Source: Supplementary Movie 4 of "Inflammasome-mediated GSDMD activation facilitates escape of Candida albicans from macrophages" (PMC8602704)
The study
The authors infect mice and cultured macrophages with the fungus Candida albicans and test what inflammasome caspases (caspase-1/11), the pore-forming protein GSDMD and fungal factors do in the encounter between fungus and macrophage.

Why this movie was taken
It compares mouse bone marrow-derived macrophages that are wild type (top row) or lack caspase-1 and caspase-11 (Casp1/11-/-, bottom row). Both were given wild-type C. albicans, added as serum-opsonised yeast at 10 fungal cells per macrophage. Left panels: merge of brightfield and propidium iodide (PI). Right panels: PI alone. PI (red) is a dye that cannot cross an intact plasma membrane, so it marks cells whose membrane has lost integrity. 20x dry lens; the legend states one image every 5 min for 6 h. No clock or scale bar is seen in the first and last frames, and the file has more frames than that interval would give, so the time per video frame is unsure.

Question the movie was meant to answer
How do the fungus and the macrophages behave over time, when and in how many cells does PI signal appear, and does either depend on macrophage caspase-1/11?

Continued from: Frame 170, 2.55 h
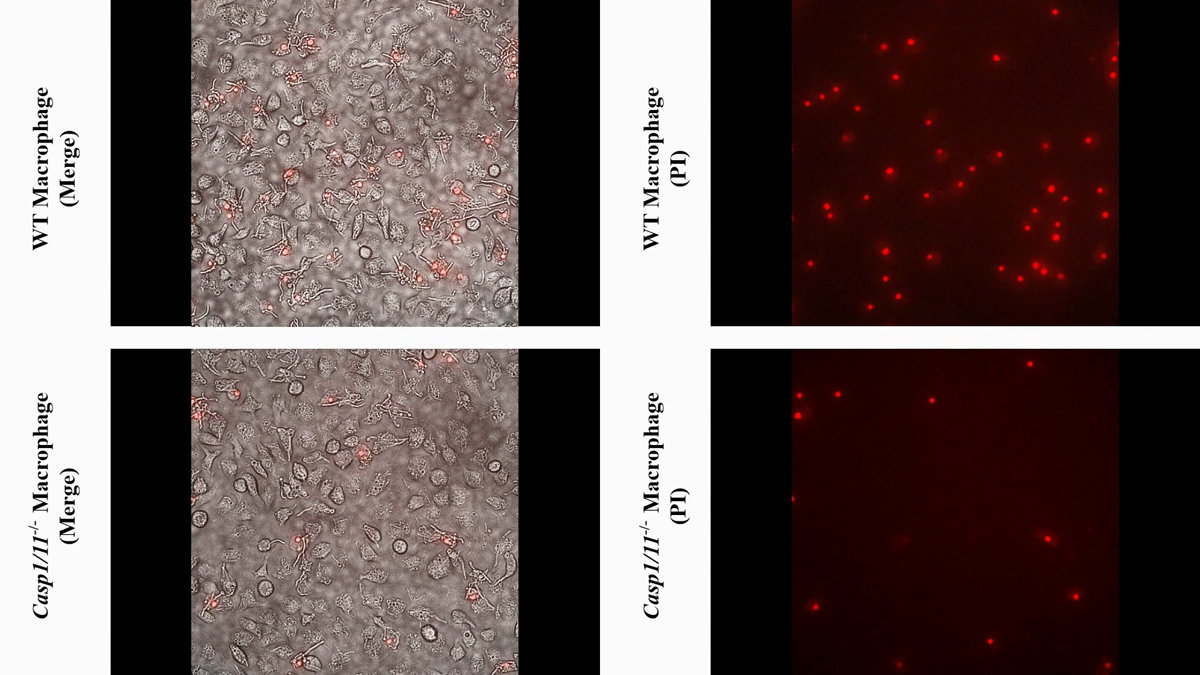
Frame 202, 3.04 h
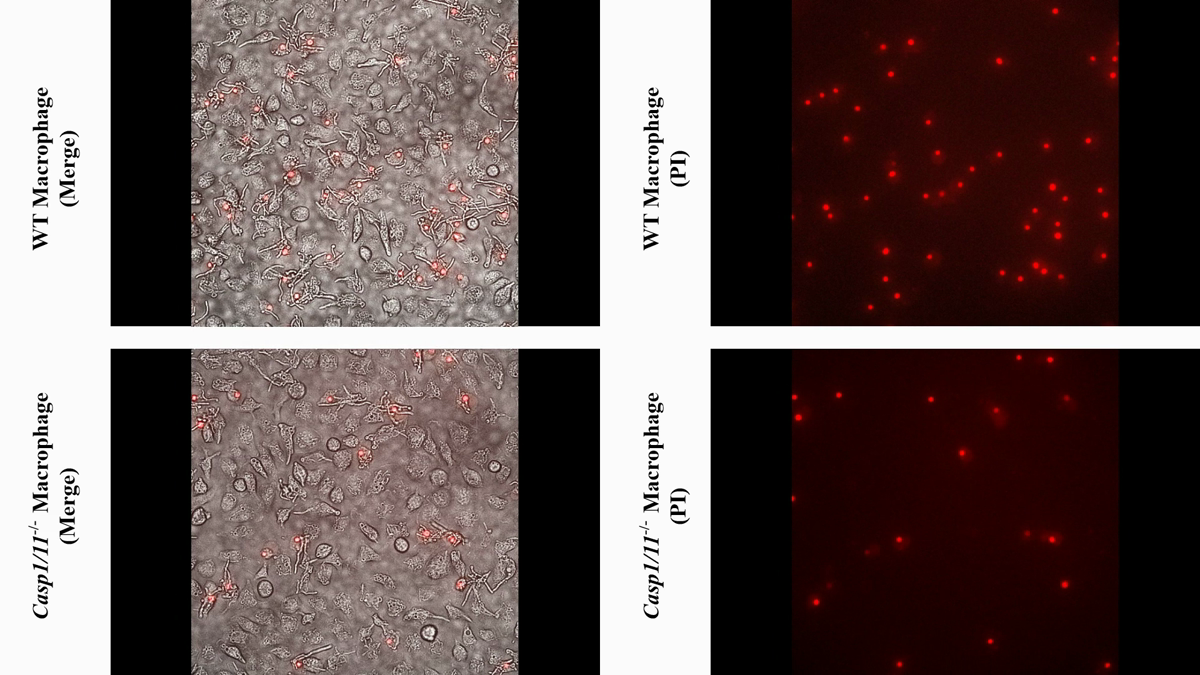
Caspase-independent membrane failure is now outpacing wild-type failure. Casp1/11-/- macrophages rise from 12 clear PI sites and one haze to about 16 clear and four dim ones, while wild type gains only about three, reaching the high forties. The gap narrows but remains more than twofold. Two knockout cells pass from faint haze to compact spot over a few images, so dye entry looks similar without either caspase.

Most knockout positives sit among lengthening *Candida* filaments, and one positive nucleus has shifted beside them while others stayed put. Direct hyphal damage, candidalysin or another death pathway could all breach these membranes. Several dim sites appear together in the last step and are already plain in the merge, so this jump is partly the lagging PI panel catching up.

In wild type, two lasting hazes have condensed, which supports slow leakage, the faint site near the upper right edge has become a spot, and a small edge spot on the left has strengthened. Many macrophages of both genotypes still exclude PI.

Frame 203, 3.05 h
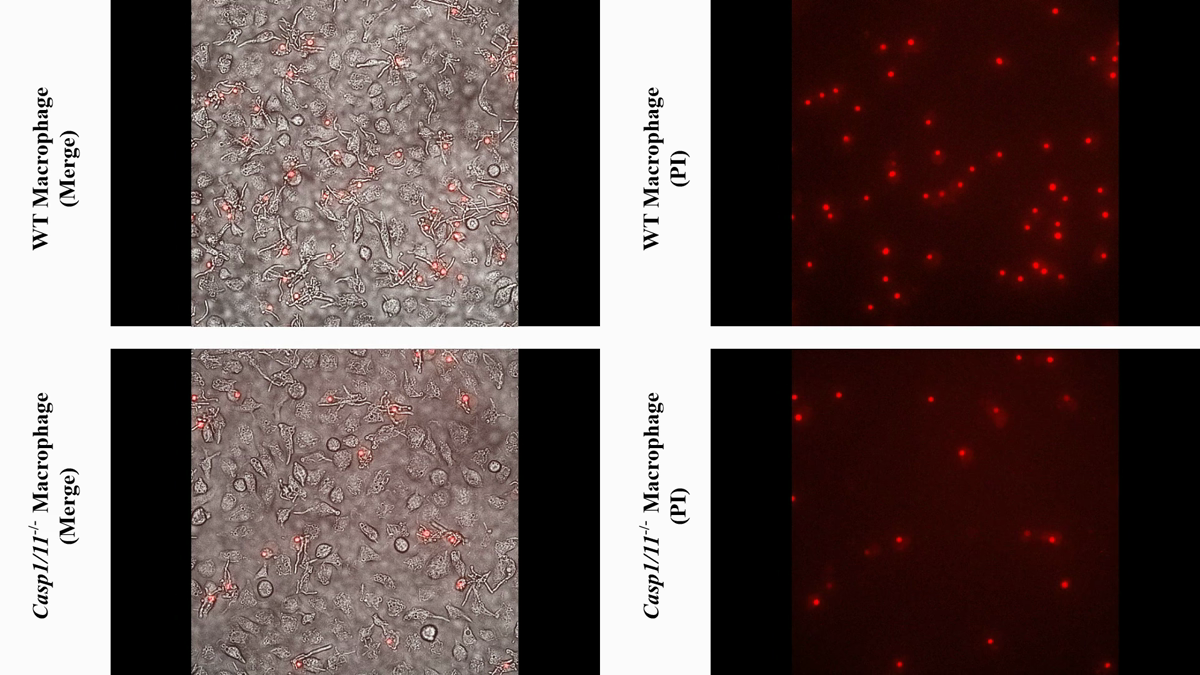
Neither genotype shows a new membrane failure over this step. Every PI-positive wild-type and Casp1/11-/- macrophage keeps its place, and the four dim knockout sites have neither condensed nor clearly brightened. The slight, even change in background PI signal is not dye entering cells. The PI panels may simply be repeating one acquired image, so this does not show that death has paused, and the persistence of the dim sites is not yet independent evidence that those cells are leaking.

Several Casp1/11-/- positives have a compact spot with a broader, off-centre glow beside it. This probably reflects PI concentrated on nuclear DNA plus weaker binding to RNA in the permeable cell body, although out-of-focus light could contribute. If so, these membranes admit dye to the whole cell without either caspase. The more than twofold genotype gap is unchanged, and many macrophages in both layers still exclude PI among the *Candida* filaments.

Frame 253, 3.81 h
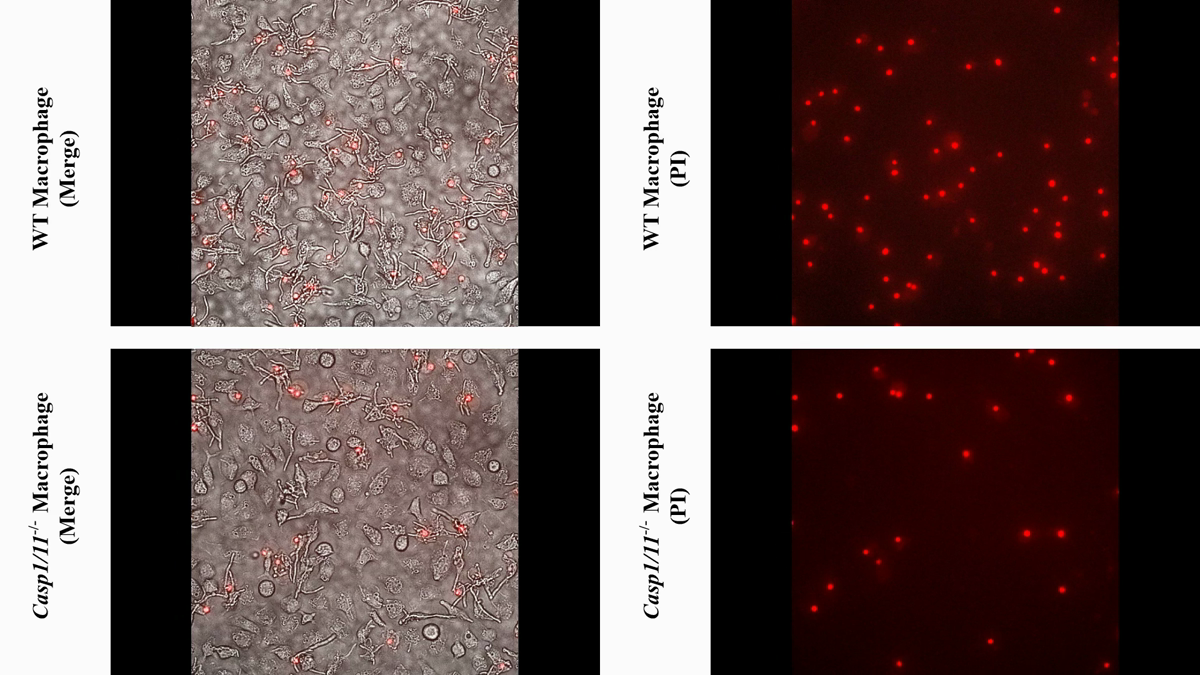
Membrane failure has picked up again in the wild-type macrophages, from the high forties to just over 60 PI-positive sites, with many new sites by 3.43 h. In Casp1/11-/-, all four dim sites condense, confirming leakage, and about five more appear, giving roughly 25. Wild-type failure has therefore overtaken again after the knockout's faster spell, and the gap stays a little over twofold.

Dye entry again looks similar without the caspases. One knockout haze beside filaments splits into two adjoining spots by 3.69 h, so it was probably two neighbouring nuclei, in one cell or two.

*Candida* hyphae have lengthened in both genotypes, but they now form a more continuous network among wild-type macrophages and stay in more separate groups among Casp1/11-/- cells. Caspase-dependent lysis may release hyphae to spread, though uneven fungal load or fields could also explain this. Late wild-type deaths probably mix inflammasome pores with hyphal or candidalysin damage.

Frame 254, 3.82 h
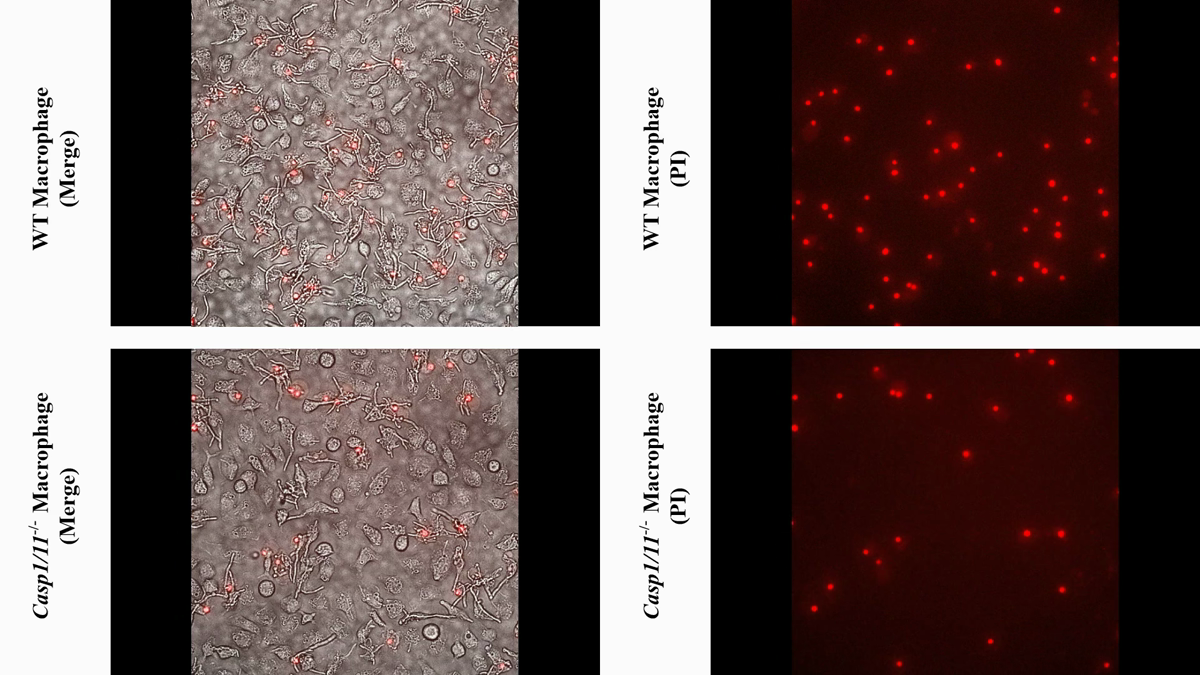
Neither layer shows a definite new membrane failure over this step. Every PI-positive wild-type macrophage, just over 60 in all, and the roughly 25 Casp1/11-/- positives keep their places, and no existing site clearly condenses or brightens. The Casp1/11-/- layer may have one candidate, a very faint, diffuse glow near the group of filaments low on its right side. A cell just starting to leak would look like this, as would out-of-focus light or noise, so it must persist and condense before it counts.

The PI background in the knockout rises slightly and evenly, which is not dye entering cells. *Candida* hyphae and the intact macrophages in the merges look essentially the same, so the interval is probably too short to show growth or a real pause in death. The roughly twofold genotype gap is therefore neither strengthened nor weakened.

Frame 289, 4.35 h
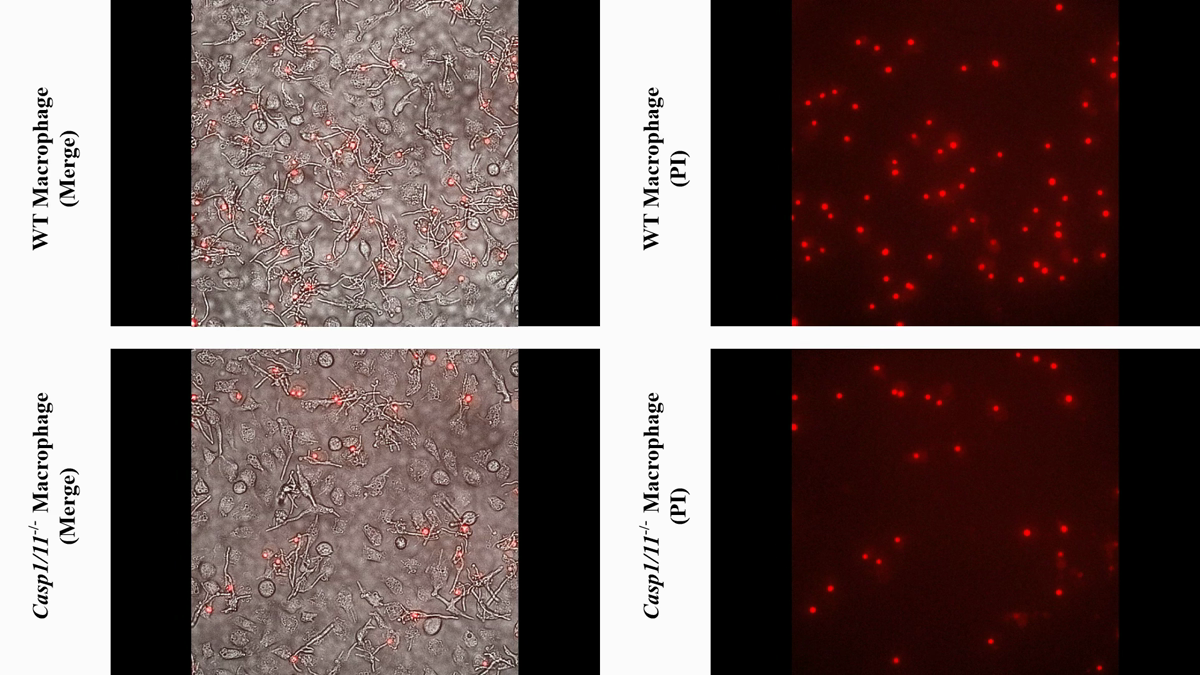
Macrophages of both genotypes keep losing membrane integrity. Wild-type PI-positive sites rise from just over 60 to the high sixties, several of them beginning by 4.08 h as hazes in neighbouring cells among dense hyphae low in the layer. Shared fungal load or spreading hyphal damage could explain such clustering.

Casp1/11-/- macrophages rise from roughly 25 to the low thirties, so in this interval they gain as many failing cells as wild type. One condenses from a haze seen at 4.01 h and another from a haze seen at 4.17 h, so dye can fill these cells quickly without either caspase. Several weaker glows also emerge after 4.08 h around the right-hand filaments. They support continued leakage where I noted a faint candidate, though I cannot match it to one cell. The patchiest looks stronger in the merge, so the PI panel lags again.

*Candida* hyphae lengthen in both layers. One knockout positive nucleus moves beside a growing filament group while neighbours hold position, suggesting mechanical displacement. The gap remains a little over twofold: caspase-1/11 still raises total failure, while late hyphal damage probably adds to both.

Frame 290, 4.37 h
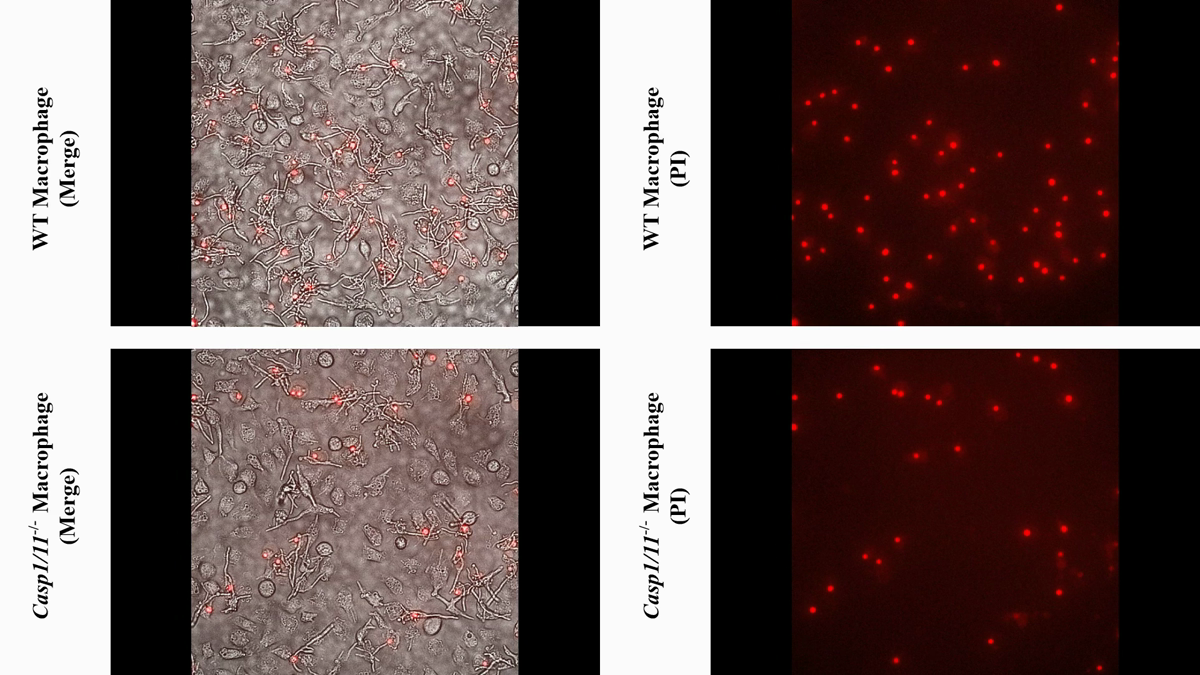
Wild-type macrophages show leakage progressing more than any definite new death. Among the dense hyphae low in the layer, one PI-positive site that was broad and hazy now has a sharper compact spot with weaker glow beside it, as expected when dye settles on nuclear DNA. A haze near a right-hand group of positives has strengthened slightly, and a few very faint, irregular glows have appeared close to the lower edge. These could be cells starting to leak, or released nucleic acid or out-of-focus signal, so they must persist before they count.

Two touching wild-type spots now appear as one. The nuclei have probably been pushed into overlap, perhaps by growing hyphae, although a focus change could do the same.

Casp1/11-/- PI signal and both merges are essentially unchanged and may not have advanced with the wild-type PI panel. The roughly twofold gap stands, and this step adds nothing on caspase dependence or hyphal growth.

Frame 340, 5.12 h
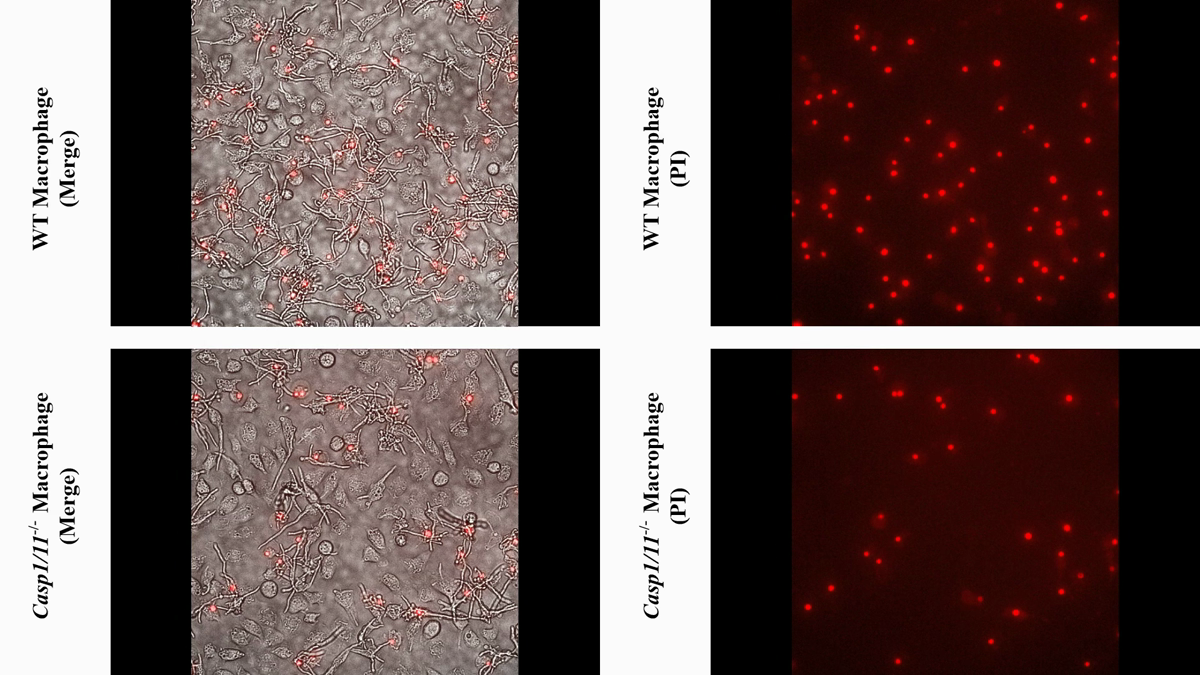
Wild-type macrophages fail in another burst, now amid denser *Candida* hyphae, while failure in the knockout almost levels off. Wild-type PI-positive sites rise from the high sixties to the high seventies, nearly all by 4.76 h. A compact spot has formed by then among the faint glows near the lower edge, so at least one came from a leaking cell. In the upper right of the layer, a haze seen at 4.75 h becomes a spot by 5.00 h. The haze beside the right-hand group stays diffuse.

Casp1/11-/- macrophages gain only about two sites, reaching the mid-thirties: the patchy right-hand glow has condensed by 4.62 h, and another spot with surrounding haze appears near the central filaments. This confirms continuing caspase-independent leakage, probably from hyphal damage or another death pathway, but at this stage it is slower than in wild type even allowing for the lagging PI panel.

Several permeable knockout nuclei have shifted, probably pushed by lengthening hyphae. One at the left edge has vanished, perhaps displaced out of view rather than repaired. The gap remains a little over twofold, and many macrophages still exclude PI, especially without the caspases.

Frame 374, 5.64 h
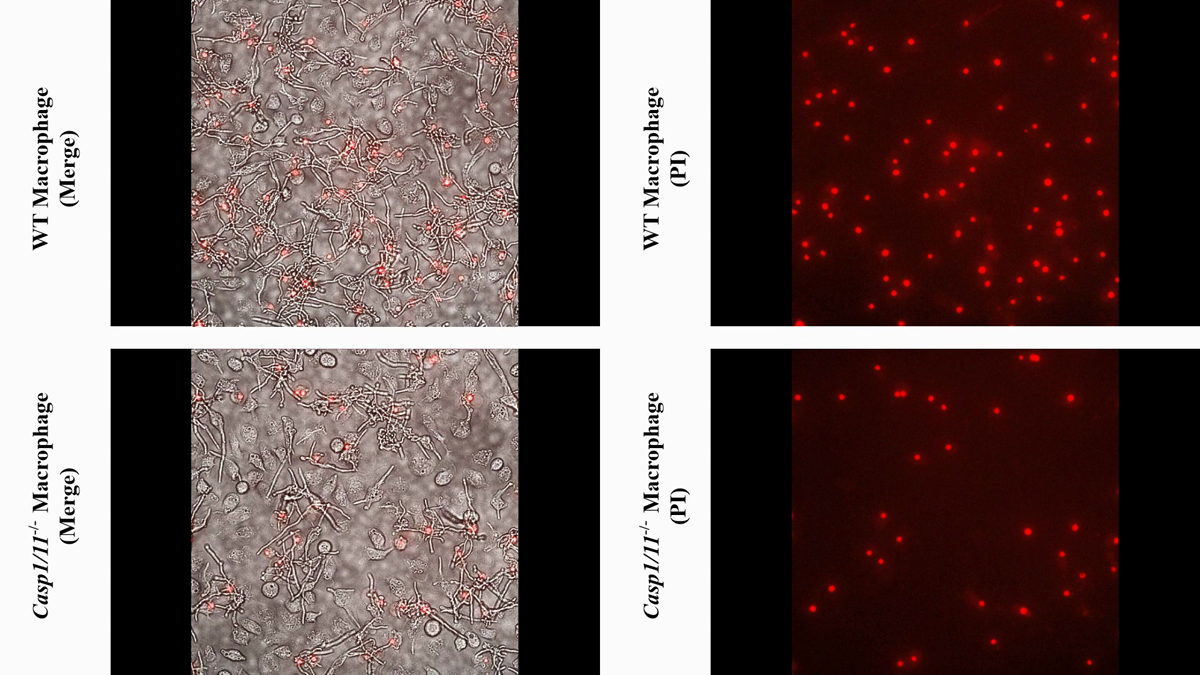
Macrophages of both genotypes continue to fail slowly as *Candida* hyphae lengthen around them. Wild-type PI-positive sites rise from the high seventies to about 85. The clearest additions form by about 5.29 h in a central group of permeable cells among dense hyphae, where a compact spot and surrounding glow suggest dye entering and settling on nuclear DNA. A few more appear near the top of the layer. One of these has a faint PI streak running from its spot along a hypha, probably the leaky body of a macrophage stretched along the filament, though a permeable hypha could look alike.

Casp1/11-/- macrophages gain only about one clear site in the PI panel, beside an existing positive near the lower edge, and a dim site at the lower right becomes more compact. In the last images, the merge also shows a rounded knockout macrophage next to hyphae and another cell among the lower hyphae turning PI-positive, with no matching spots in the lagging PI panel. Membrane failure near hyphae thus continues without either caspase.

Several permeable knockout nuclei move relative to their neighbours, probably pushed by growing hyphae. The gap stays a little over twofold, and many knockout macrophages remain spread and PI-negative, so extensive filamentation nearby is not sufficient for prompt lysis.

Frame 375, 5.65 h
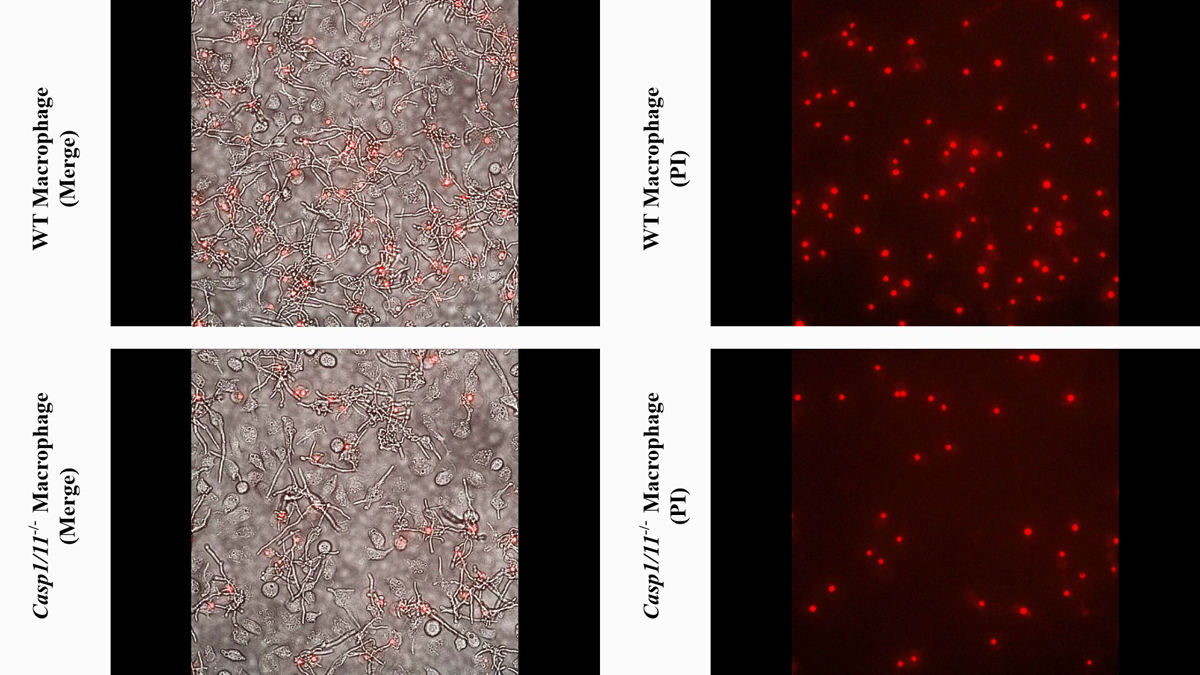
One wild-type macrophage near the top right of the layer has passed from early to clear leakage: the PI haze there at 5.64 h is now a compact spot, as expected when dye keeps entering and settles on nuclear DNA. Two more macrophages may be starting to fail. A diffuse glow has appeared below a long-standing positive in the upper part of the layer, and a fainter one beside the positives among the central hyphae. They need to persist and condense, since nucleic acid released from dead cells or out-of-focus signal could look alike. New leakage this late, among dense hyphae, could come from GSDMD pores or hyphal damage.

Casp1/11-/- PI signal is unchanged, and the rounded macrophage already PI-positive in its merge still has no matching spot, so that panel has probably not advanced. Neither merge shows measurable hyphal growth. The slightly over twofold gap stands, untested by this step.

